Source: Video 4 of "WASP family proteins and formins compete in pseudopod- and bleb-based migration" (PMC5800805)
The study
The authors disrupt genes for actin regulators, including WASP (gene wasA), in the amoeba Dictyostelium discoideum, and test what each contributes to cell protrusions, cell shape and migration.

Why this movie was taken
It is part of the basic description of the WASP knockout. Vegetative cells migrate under a layer of agarose in a gradient of the chemoattractant folate; the direction of the gradient is not marked in the frames. Two panels, labelled: left, GFP-WASP/wasA-, knockout cells with GFP-tagged WASP put back, used as the control; right, wasA-, cells with no WASP. The images are greyscale and look like phase contrast, with dark cells and bright halos; no fluorescent marker is displayed, so GFP-WASP itself is not seen. There are 119 frames. The frame interval and the length of the scale bar (bottom left) are not stated in the text available, and no clock is printed.

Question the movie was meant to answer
How do cells without WASP compare with control cells in their overall shape, front and rear, and in how they move during chemotaxis?

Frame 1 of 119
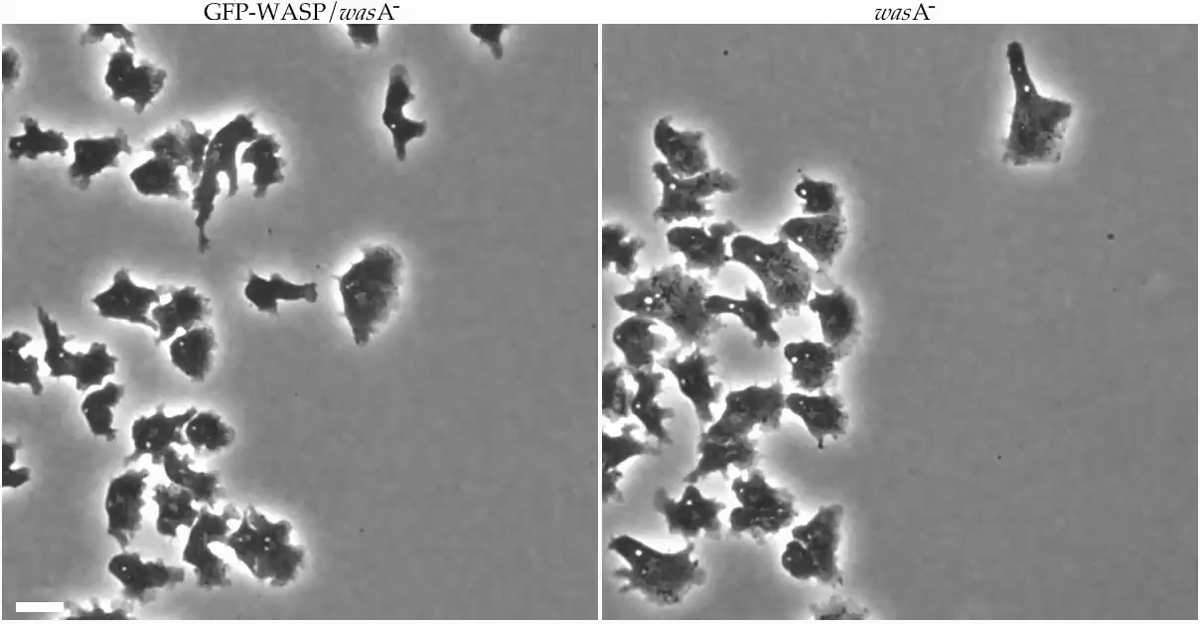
These are vegetative Dictyostelium amoebae squeezed flat under agarose, where they crawl by pushing out actin-filled pseudopods and pulling in the rear with myosin II. Folate, a cue from bacterial prey, biases where pseudopods form and persist. In earlier work, the Arp2/3 complex builds the branched actin of pseudopods, mainly under SCAR/WAVE control, while WASP, another Arp2/3 activator, is linked to clathrin-mediated endocytosis. The comparison asks what losing WASP does to the front, the rear and directed movement.

Both strains are already spread and irregular, with most cells crowded on one side of a nearly cell-free area; folate probably lies beyond it, but a still frame cannot establish direction. Control cells range from compact to elongated, and one isolated cell has a broad, thin, ragged margin facing the open area, consistent with a leading pseudopod. The WASP-null cells also have thin, ruffled margins, so they can evidently still build protrusions. One isolated knockout cell joins a broad, ragged body to a long, narrow stalk, possibly an unretracted rear. Some control cells are drawn out too, so this shape alone is not yet a phenotype; whether stalks trail, persist or retract must come from the movement.

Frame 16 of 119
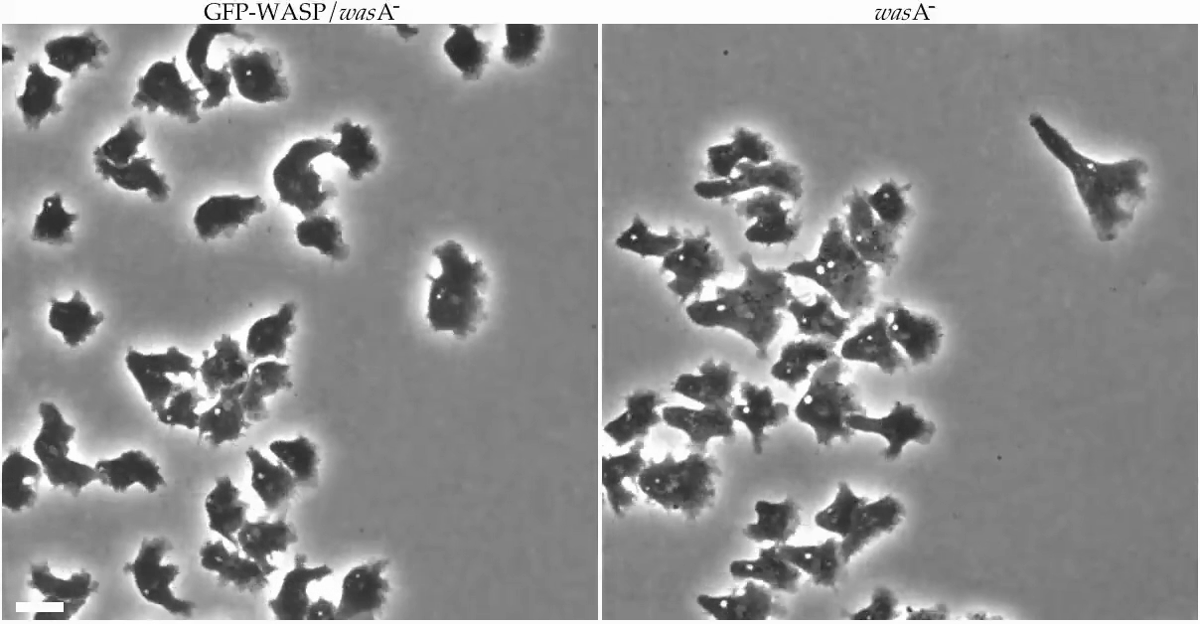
Both strains are now migrating into the open area, which supports the guess that folate lies that way. The leading WASP-null cells advance by roughly as much as the isolated control cell, so losing WASP does not visibly block pseudopod extension or folate sensing.

The rear differs more. The isolated knockout's stalk is its tail: the broad, ragged front swings toward the open area while the stalk trails behind. Its tip creeps forward but lags, so the stalk never shortens into the body. Another leading knockout cell narrows from a wedge to a thin tail, and a large cell behind keeps a smooth, tapered rear. The isolated control keeps a short, blunt rear and stays broad across its direction of travel, although curved and drawn-out controls also occur.

Because the tails are dragged along, some rear retraction continues. Without WASP, contraction, detachment or membrane recovery there is probably inefficient, but shape alone cannot separate these.

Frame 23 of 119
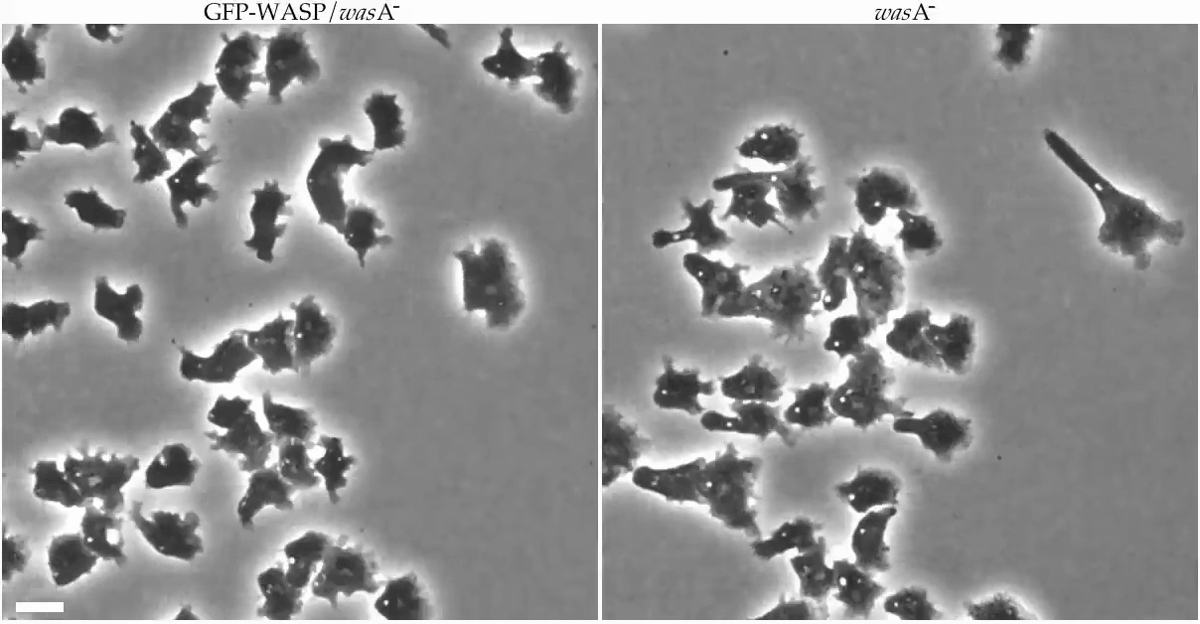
Control cells steer by making and discarding pseudopods, and their rears clear quickly. One control behind the front splits its leading pseudopod, hollows between the lobes and ends up elongated across its former path; a neighbour holds several competing lobes. Another draws out a pointed tail that shortens almost at once. The isolated control advances with a broad rear, whose trailing corners appear briefly and are pulled in.

The isolated knockout keeps its stalk throughout. The tip advances, but no faster than the body, so the stalk stays at least as long while the front narrows from a fan to a compact, ragged lobe that still pushes forward. Knockout tails are not always permanent: the leading cell with a thin tail has reduced it to a short, blunt stub while advancing about as far as the isolated control.

Slow or variable rear retraction therefore fits better than outright failure. Weak contraction, lingering adhesion or altered membrane uptake could each cause it, and other control cells remain curved or drawn out too.

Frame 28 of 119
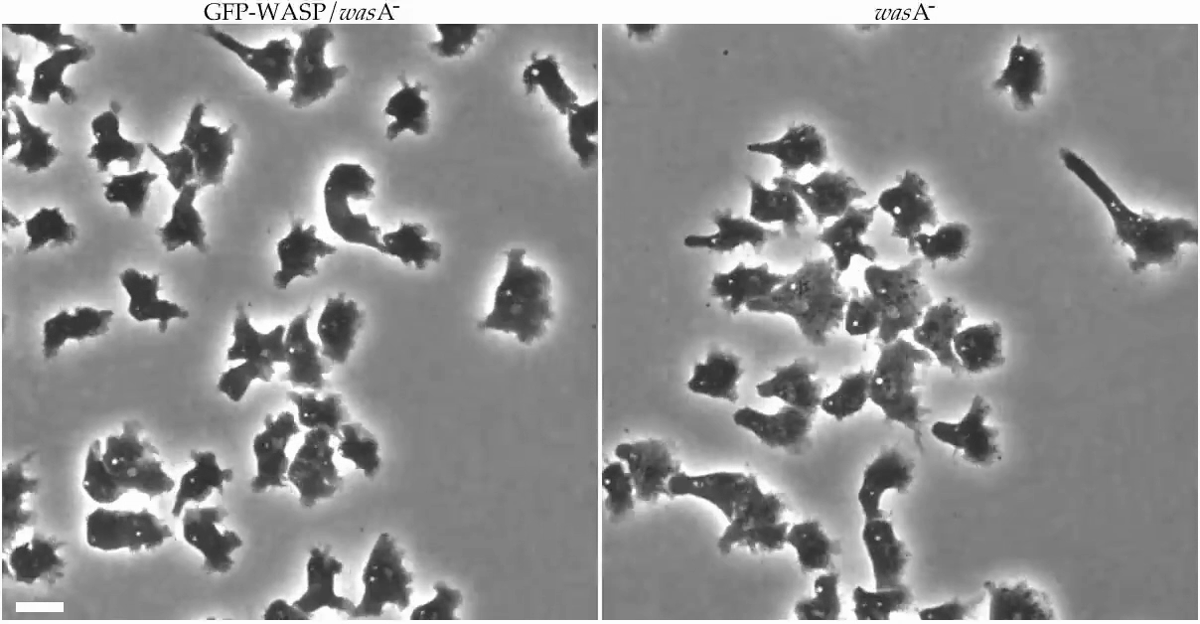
Both strains still steer by making several pseudopods and letting some win, so this does not appear to need WASP. One control behind the front becomes star-shaped with four pseudopods, then resolves into two main lobes while shifting toward the open area; a long curved control swings one end forward into a hook. The isolated knockout also forks its front, then commits mainly to the lobe nearer the open area.

Its stalk tip advances about as far as the isolated control's body, yet the stalk stays long and straight. Its attachment therefore slides or is repeatedly renewed: it drags without pinning the cell. Two knockouts higher in the group now trail narrow tails, one newly sharpened, so the feature recurs beyond one cell.

Controls make tails as well: one near the upper edge draws out a long one, while another's shortens. The difference so far is probably how long tails last, and longer tracking must test that.

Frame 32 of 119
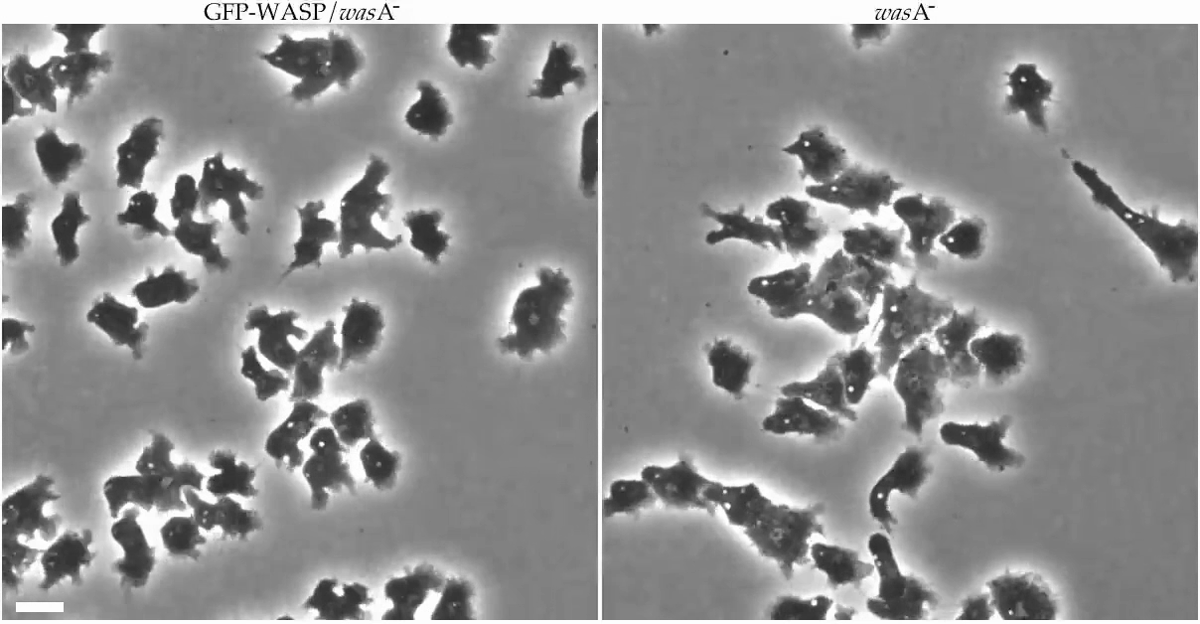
Rear retraction works in both strains but does not clear the isolated knockout's stalk. Its blunt end narrows to a point and moves forward, leaving a small speck where it had been. That speck could be a shed scrap of membrane or a retraction fibre, which would suggest the tip was still adhering and then let go. The stalk stays long and straight, and its sides begin to look uneven. The front is now passing out of the field, so how far it advances ahead of the tip can no longer be judged; the visible part still widens toward it.

The upper-edge control, by contrast, pulls its long tail down to a short point, and the hooked control fills in its bend to become a broad triangle. Other cells blur this contrast: the uppermost knockout in the group also shortens its tail, while another control draws out a fine one. Two knockouts that had been in line part with smooth, narrow rears, so contact with neighbours probably shapes some tails.

A rectangular control mass resolves into two cells; touching cells separating or division could explain this.

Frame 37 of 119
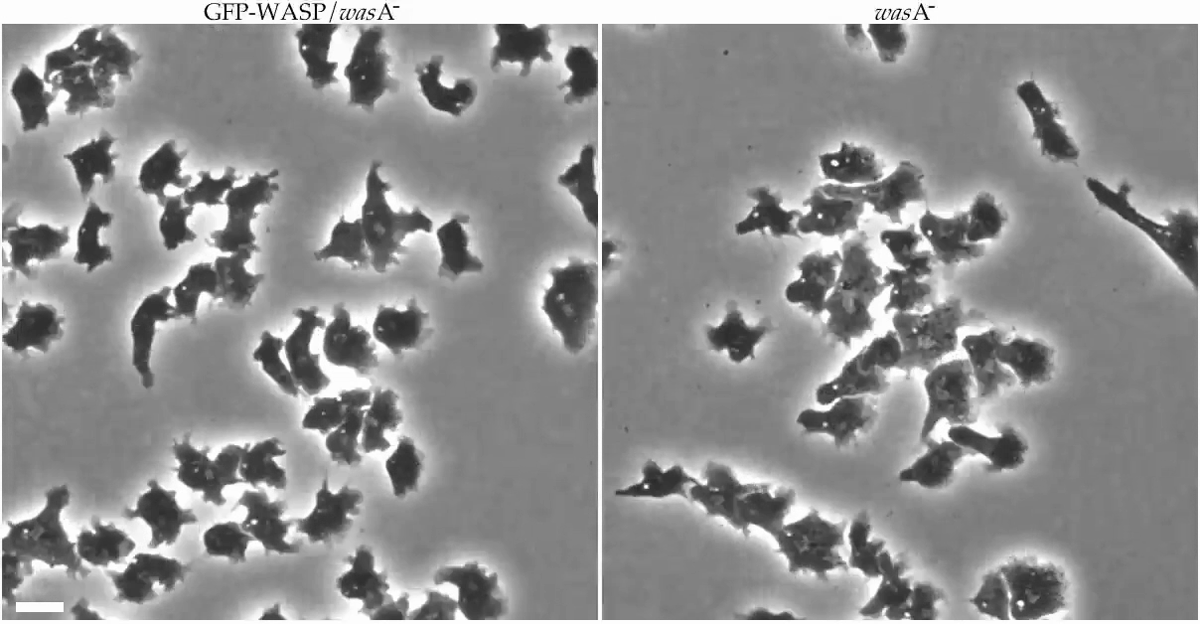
The control cells keep changing axis because pseudopods compete, with elongation the temporary result. One behind the front stretches into a long, curved cell by advancing a blunt end sideways while its other end stays against a neighbour. Another builds a tall point, then begins withdrawing it while a side pseudopod grows toward the open area. The pointed tail beside it is absorbed almost at once.

The isolated knockout continues forward with its stalk trailing, and the stalk now sprouts a small side projection. Its cortex can therefore still protrude, so incomplete suppression of protrusion at the rear joins slow retraction as a possible cause. The cell behind extends into a rod toward the stalk tip, with a faint thread between them; this could be a retraction fibre or the remnant of an earlier division.

A leading knockout keeps its smooth, club-like rear throughout, but its neighbour shortens a tail, and a lone knockout becomes star-shaped. WASP loss thus makes neither tails permanent nor pseudopods scarce.

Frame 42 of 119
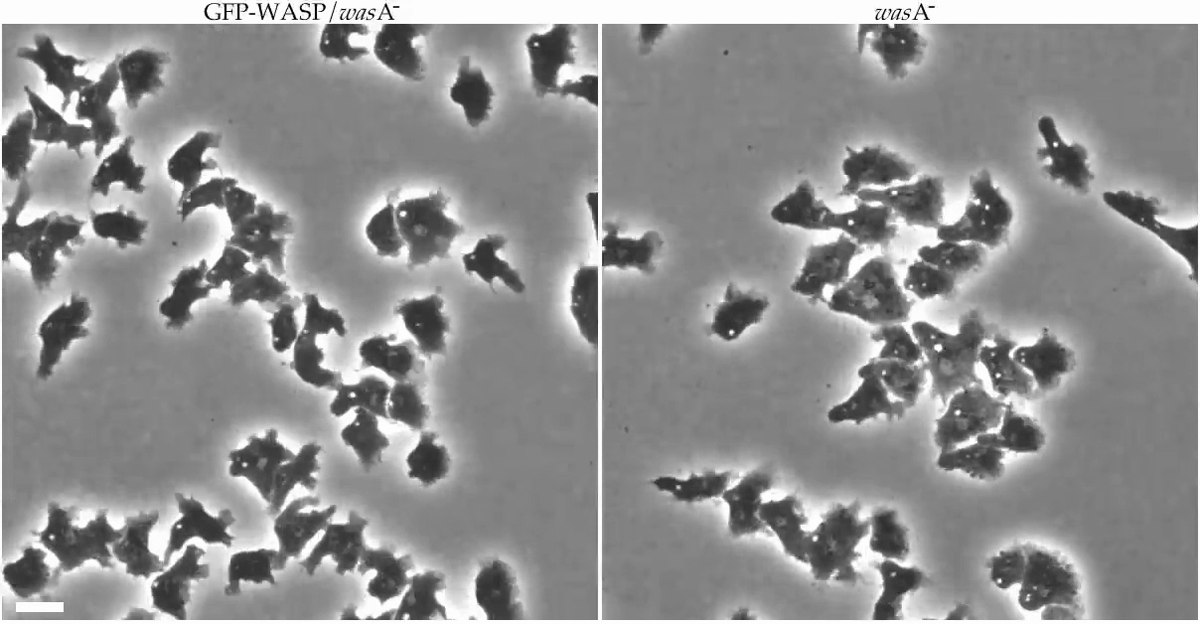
Rear clearance remains possible without WASP, but it is uneven from cell to cell. The leading knockout whose smooth club-like rear had persisted now absorbs it and becomes compact. The rod-shaped cell following the stalked knockout behaves differently: its front widens into a ragged lobe while its rear thins to a narrow, round-tipped club. That club's tip moves forward about as far as the front does, so the cell keeps its length and the rear is dragged along without being absorbed. The older stalk still trails as its cell leaves the field; its side projection broadens into an irregular, ruffled edge, and the thread to the follower fades.

The control cells reset shape quickly: the long curved cell pulls in its free end and becomes compact and many-lobed, and the tall pseudopod is fully withdrawn as that cell spreads broadly. Yet another curved control stays elongated against its neighbours.

The star-shaped knockout resolves into a wedge, so it can still select a dominant axis. Imperfect coupling between protrusion and rear contraction or membrane recovery is probable, but unproven.

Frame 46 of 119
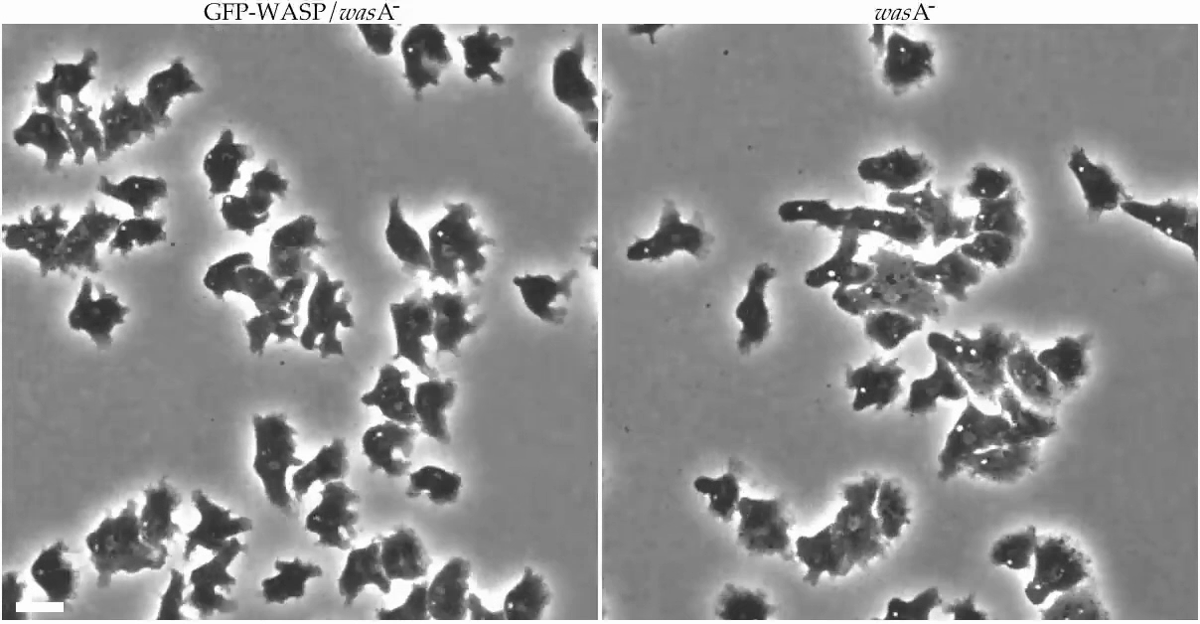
Rear clearance in the WASP knockout looks delayed in some cells rather than blocked. The follower behind the old stalk collects its narrow club, becoming a compact wedge by the end, so that stalk was transient. At the back of the main group, two knockouts meet end to end and press together until the seam between them nearly disappears, making a long rod. The outline therefore comes from contact, although the smooth, rounded rear of the hind cell hardly moves over the last frames while its front stays against its neighbour. Below, a knockout with a pointed tail pulls it in as the body advances.

Controls anchor and release too. One pressed against a larger neighbour draws out a thin tail whose tip stays put for about three frames, then yields as the cell thickens to a short spindle. The hooked control straightens as its curved end is drawn up, and the isolated control gathers its rear and forks its front.

Tail adhesion is therefore probably common to both; the unproven difference is how promptly contraction or membrane recovery overcomes it.

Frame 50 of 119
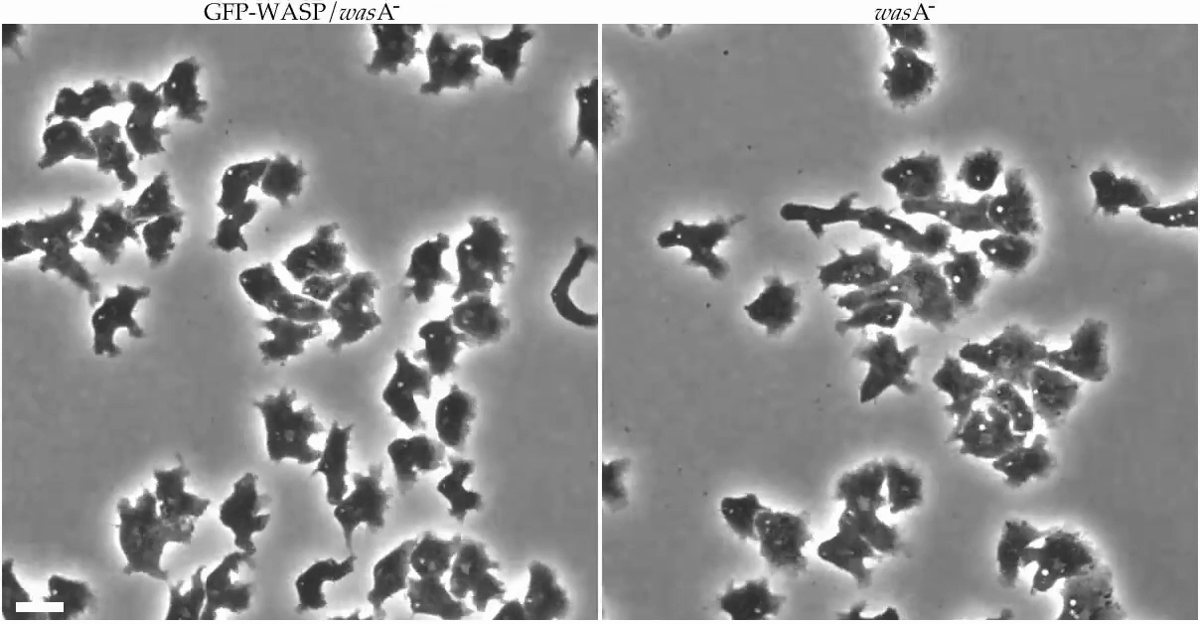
WASP-null cells can keep pushing forward while the rear stays put. The rod at the back of the knockout group is two cells end to end. The hind one keeps its rounded rear tip in place over this interval while its front extends, so its body lengthens and thins. By the end it puts out two side lobes just behind the junction with the cell ahead, probably competing pseudopods from a blocked front. Persistent adhesion with weak contraction would fit the still rear, but the neighbour in front may also hold the cell back.

Other knockouts still clear their rears: a lone spindle rounds up, and another cell behind the group advances with a blunt rear and a forked front.

Control cells can also become long and thin, but the isolated one does so differently. Its two front lobes both persist and spread apart, drawing the body into a smooth arc, probably unresolved pseudopod competition rather than a trailing tail. The tapered control beside its large neighbour becomes compact almost at once, while another draws out a fine tail. Elongation alone is therefore a poor measure of WASP loss.

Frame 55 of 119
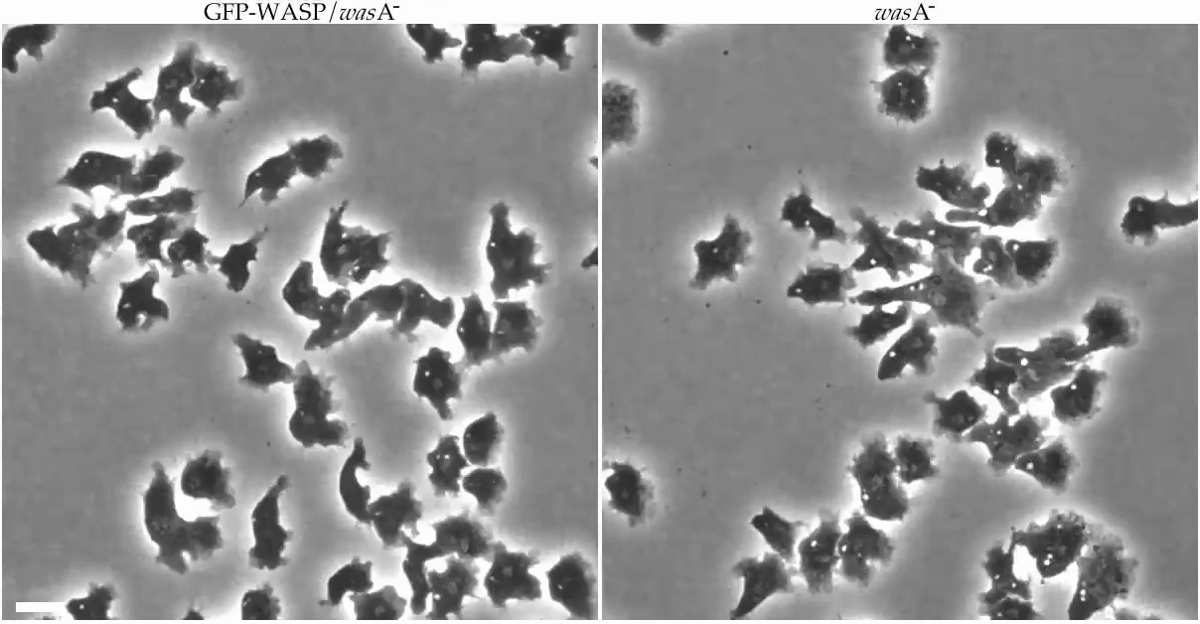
Cells of both strains let go of end-to-end contacts. The knockout rod opens at its seam: the front cell slips forward among its neighbours, while the hind cell, freed at its leading end, spreads two or three lobes, then drops them and becomes compact and ragged. Its rounded rear moves up only slightly. A front blocked by the cell ahead, as well as slow rear release, may therefore have held it stretched.

A similar chain separates among the controls: the middle cell, still pressed against the one ahead, drags out a narrow tail toward the follower, then frees it and quickly shortens it to a point. Another control absorbs its fine tail in about two frames, and the isolated control loses its lower lobe as it leaves the field, consistent with one pseudopod winning.

A crowded, large knockout trails a long taper behind a broad front, whereas a lone one behind the group becomes compact. Delayed rear clearance without WASP remains possible, but variable.

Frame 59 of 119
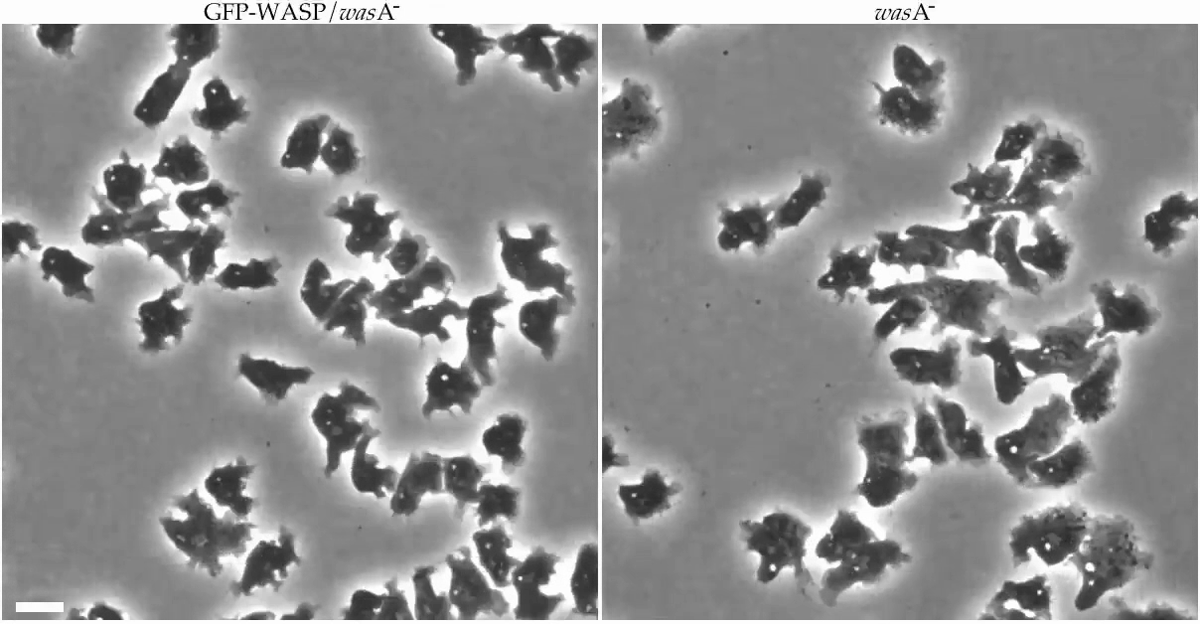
Contacts between cells reshape both strains, and the knockouts show how a false "stalk" can arise: two separate WASP-null cells trailing behind the group meet end to end and line up as a rod, with only a narrow gap at the junction. Another pair at the group's rear slide over each other until their outlines merge; one of them keeps a fine tail fastened behind it.

Rear clearance without WASP remains uneven. A knockout with a tapered rear becomes blunt and compact within about three frames while advancing, whereas the crowded one above still trails its long taper, whose tip creeps forward less than its broad front.

Among controls, one spindle absorbs most of its tail quickly. A crescent-shaped control, though, keeps a narrow arm against a neighbour while a new pseudopod turns it into an L, so adhesion or crowding probably delays retraction there too. An elongated control shape resolves into two compact cells; these had met end to end several frames earlier, so this is contact coming apart rather than division.

